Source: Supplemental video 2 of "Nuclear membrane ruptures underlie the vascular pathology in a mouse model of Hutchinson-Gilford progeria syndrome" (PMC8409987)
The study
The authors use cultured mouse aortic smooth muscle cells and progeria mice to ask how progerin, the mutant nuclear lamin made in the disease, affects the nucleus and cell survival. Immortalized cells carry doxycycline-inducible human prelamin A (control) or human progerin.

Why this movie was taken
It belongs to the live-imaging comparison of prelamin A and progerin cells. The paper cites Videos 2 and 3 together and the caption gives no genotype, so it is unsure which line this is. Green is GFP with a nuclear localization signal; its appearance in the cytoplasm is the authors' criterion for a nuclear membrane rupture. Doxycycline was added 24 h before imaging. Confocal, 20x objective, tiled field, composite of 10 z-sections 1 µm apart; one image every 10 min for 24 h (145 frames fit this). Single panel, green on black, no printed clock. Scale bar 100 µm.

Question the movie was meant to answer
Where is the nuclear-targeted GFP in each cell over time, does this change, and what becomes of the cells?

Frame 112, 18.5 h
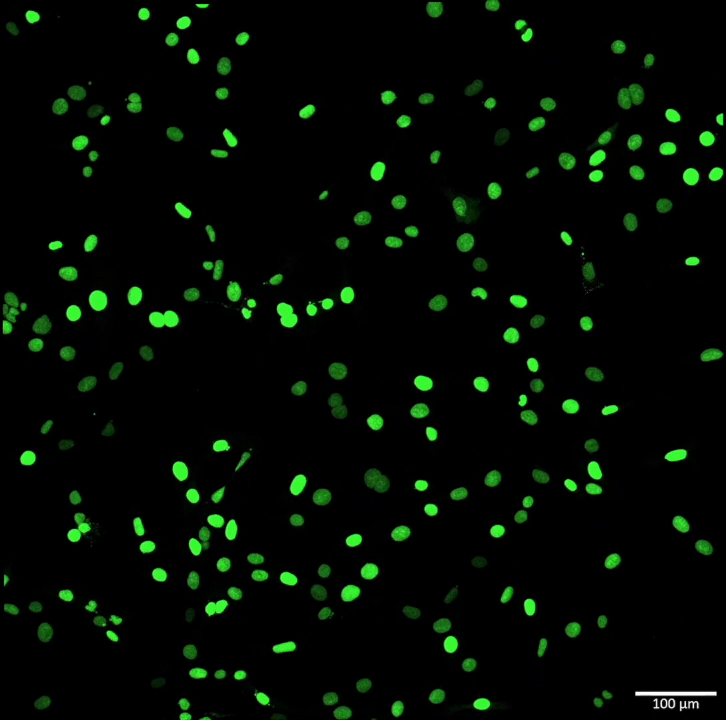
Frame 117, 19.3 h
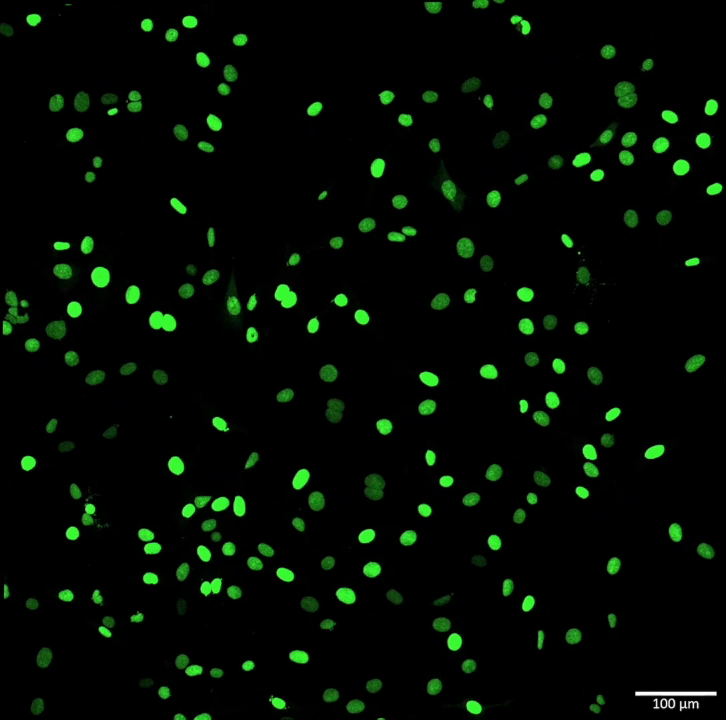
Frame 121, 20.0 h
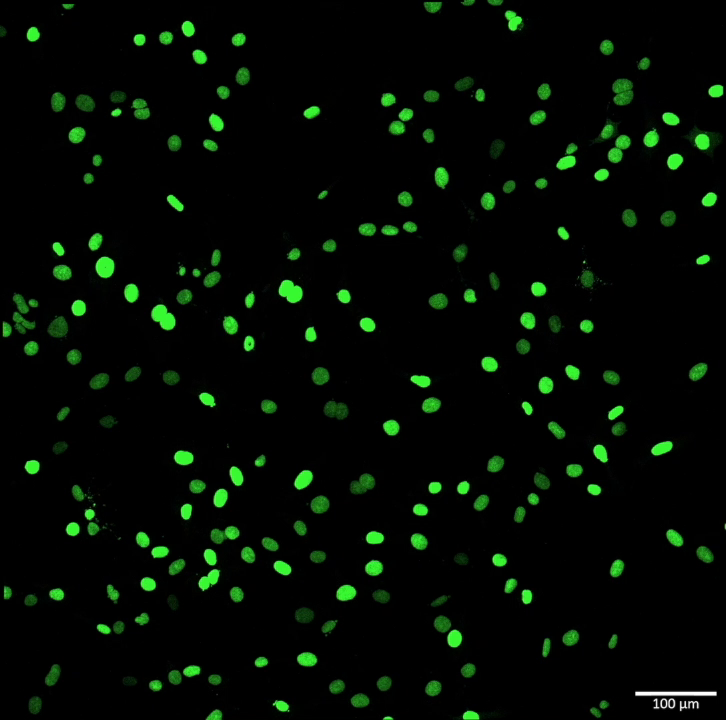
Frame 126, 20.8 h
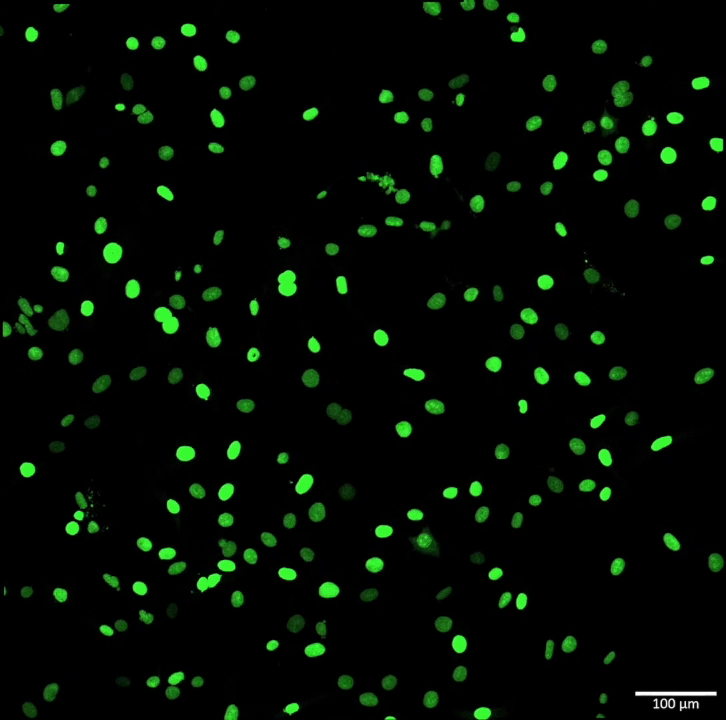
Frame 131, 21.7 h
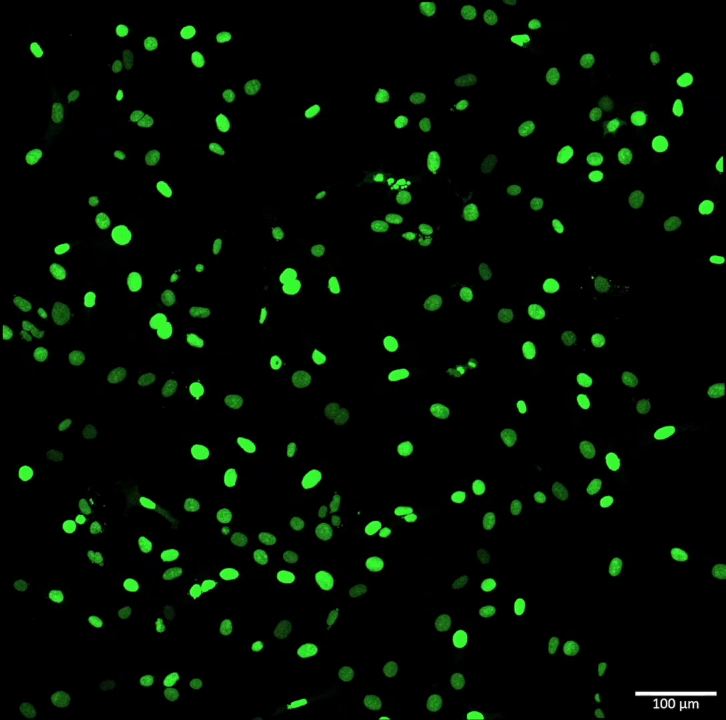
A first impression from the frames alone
One nucleus of a probable binucleate cell leaks alone, refills to match its partner, and both enter an abnormal mitosis within the hour. At 19.5 h one member of the pair dims and GFP enters the cytoplasm while the other keeps its GFP; by 20.0 h they are equally bright. From 20.2 h both are replaced by one dim round body, which later gives at least three unequal bodies. Two nuclei in shared cytoplasm are an internal control, so a leak in only one points to a local envelope weakness rather than a failure of import in the whole cell. The closeness to mitotic entry raises a second possibility, that the envelope is more fragile in late G2 or prophase, or that the two nuclei are out of step. One case cannot separate these.

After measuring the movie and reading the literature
One of two twin nuclei leaks, then refills
In one cell that very probably has two nuclei, one nucleus briefly leaked a green nuclear protein and refilled while its intact twin became brighter than before, perhaps by capturing some of the leak; the cell then divided abnormally, but the counts give no sign that leaks and division are linked.

Two things cannot be tested here: there is no membrane, DNA or cell-cycle marker, and frames are 10 min apart. The link with mitosis was tested and came out against.

One event, in one cell, is real. Two touching nuclei of equal, unsaturated brightness stay together from the first frame. At frame 118 (19.5 h) nucleus A loses about 47% of its GFP while B is unchanged, and haze fills the cell body in the same frame. Drift, gain and focus do not explain it.

A refills to its own former level within 20 min, but does not match B. B rises 37-39% above its mean, leaving A/B at about 0.74 against 0.92-1.01 before. The summed nuclear signal drops by about a quarter and returns. The likely reading is that both import from one cytoplasm and the intact nucleus keeps some of what its sister lost. Measurements against: B's projected total only just exceeds its earlier maximum (21.5k vs 20.4k), and a second binucleate-like pair entering mitosis without a leak brightened 10-15%, once about 23%, by compaction. In that pair both nuclei rose together (A/B 0.95-1.02, last frame 1.14), so compaction explains part of B's rise but not the imbalance. I put uptake at 0.6.

Mitosis follows: one round body from frame 122, three unequal bodies to the end. The counts give no link with the leak. Of 15 other rupture-and-recovery events in about ten mononucleate cells, none was seen to lead to division within about 2 h, with two followed incompletely. None of six usable mononucleate divisions, nor the other binucleate division, had a preceding dip. Chance alone predicts 0.13-0.19 coincidences. Binucleate cells often enter mitosis and some divide multipolarly without a rupture (PMC3208627); the second pair here also gave unequal bodies. A cell-cycle effect remains possible in principle (PMC10329659).

A leak in one nucleus only argues for a local breach rather than whole-cell import failure, which agrees with known ruptures that refill with a half-time of about 13 min in the fast class (PMC4962089). The movie is probably the prelamin A control, so nothing here concerns progerin.

The source paper plots ruptures per cell (Fig. 1F-I, Fig. S1E) and not this. No clean repeat was found in the other movies. What remains new is a single suggestive imbalance between sister nuclei, testable by laser rupture of one nucleus in binucleate cells.

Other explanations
1) Envelope more fragile in late G2/prophase. Test run, came out against: 0 of 15 other rupture-and-recovery events (about 10 mononucleate cells, several repeated) were seen to be followed by division over about 2 h in the strips; one event near the edge was partly out of view, and the f138 event had only about 1 h left. 0 of 6 usable mononucleate divisions (8 chosen, 2 discarded: one tracked only 4 frames, one with a track swap) and 0 of 1 other binucleate division had a preceding dip. Expected coincidences by chance: about 1.2% per rupture, 0.13-0.19 in total (my estimate from counts 155->237). Literature for: G1 resists envelope stress better than S/G2 in U251MG cells (PMC10329659). 0.08.

2) B brightens only by compaction. Partly true: 10-23% in the second binucleate pair; but at most 8% in 6 usable mononucleate divisions. Does not explain the unequal ratio unless A was still refilling. 0.35 as the whole explanation of B.

3) Asynchronous envelope breakdown in A. Against: A refilled before common breakdown. 0.05.

4) Two abutting cells. Against: equal pairing for 19.5 h, common round body. No membrane marker. 0.1.

5) Focus or overlap artefact. Against: haze in the same frame, ten-section composite. 0.03.

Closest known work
Nearest opened: PMC4962089 (passages): spontaneous ruptures in lamin A/C-knockout MEFs; fast class refills with half-time 13+-6 min, slow 67+-43 min. Same: leak and refill, compatible with the fast class. Left as new: only the side-by-side comparison of two nuclei in one probable cell and the lasting 0.74 imbalance, n = 1.
PMC3208627 (opened): binucleate cells mostly enter mitosis and a fraction divide multipolarly (15-18% in 3T3, 38% in p53-null MEFs), with no rupture needed; accounts for the abnormal division.
PMC10329659 (opened): G1 more resistant than S/G2 to imposed envelope stress, glioblastoma.
PMC8035210 (opened): unequal protein levels among nuclei of one multinucleate cell; no rupture.
PMC8409987 (opened): source.
Search hits only, not opened: PMC13761373, PMC12669966, PMC5355243.
No paper found on capture of leaked reporter by an intact sister nucleus; the search covers titles and abstracts only.

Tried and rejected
First detector returned nothing; rewritten, but its drop filter lists 35 events including divisions and misses the event at issue, so it is not a census. Pair screen for further one-sided leaks: the main-movie candidates at f103, 77, 64, 116, 16 were separate cells, fragments or tracking swaps. Haze-area detector gave too many groups to count. Cell at (425,540), f126: ordinary envelope breakdown then two daughters. My earlier statement that eight divisions brightened at most 10% is withdrawn: only six are usable (at most 8%); (41,367,553) read 1.30 but its track had swapped with a bright neighbour, (52,624,122) had 4 frames. Other touching pairs checked: (145,117) did not divide by f145.

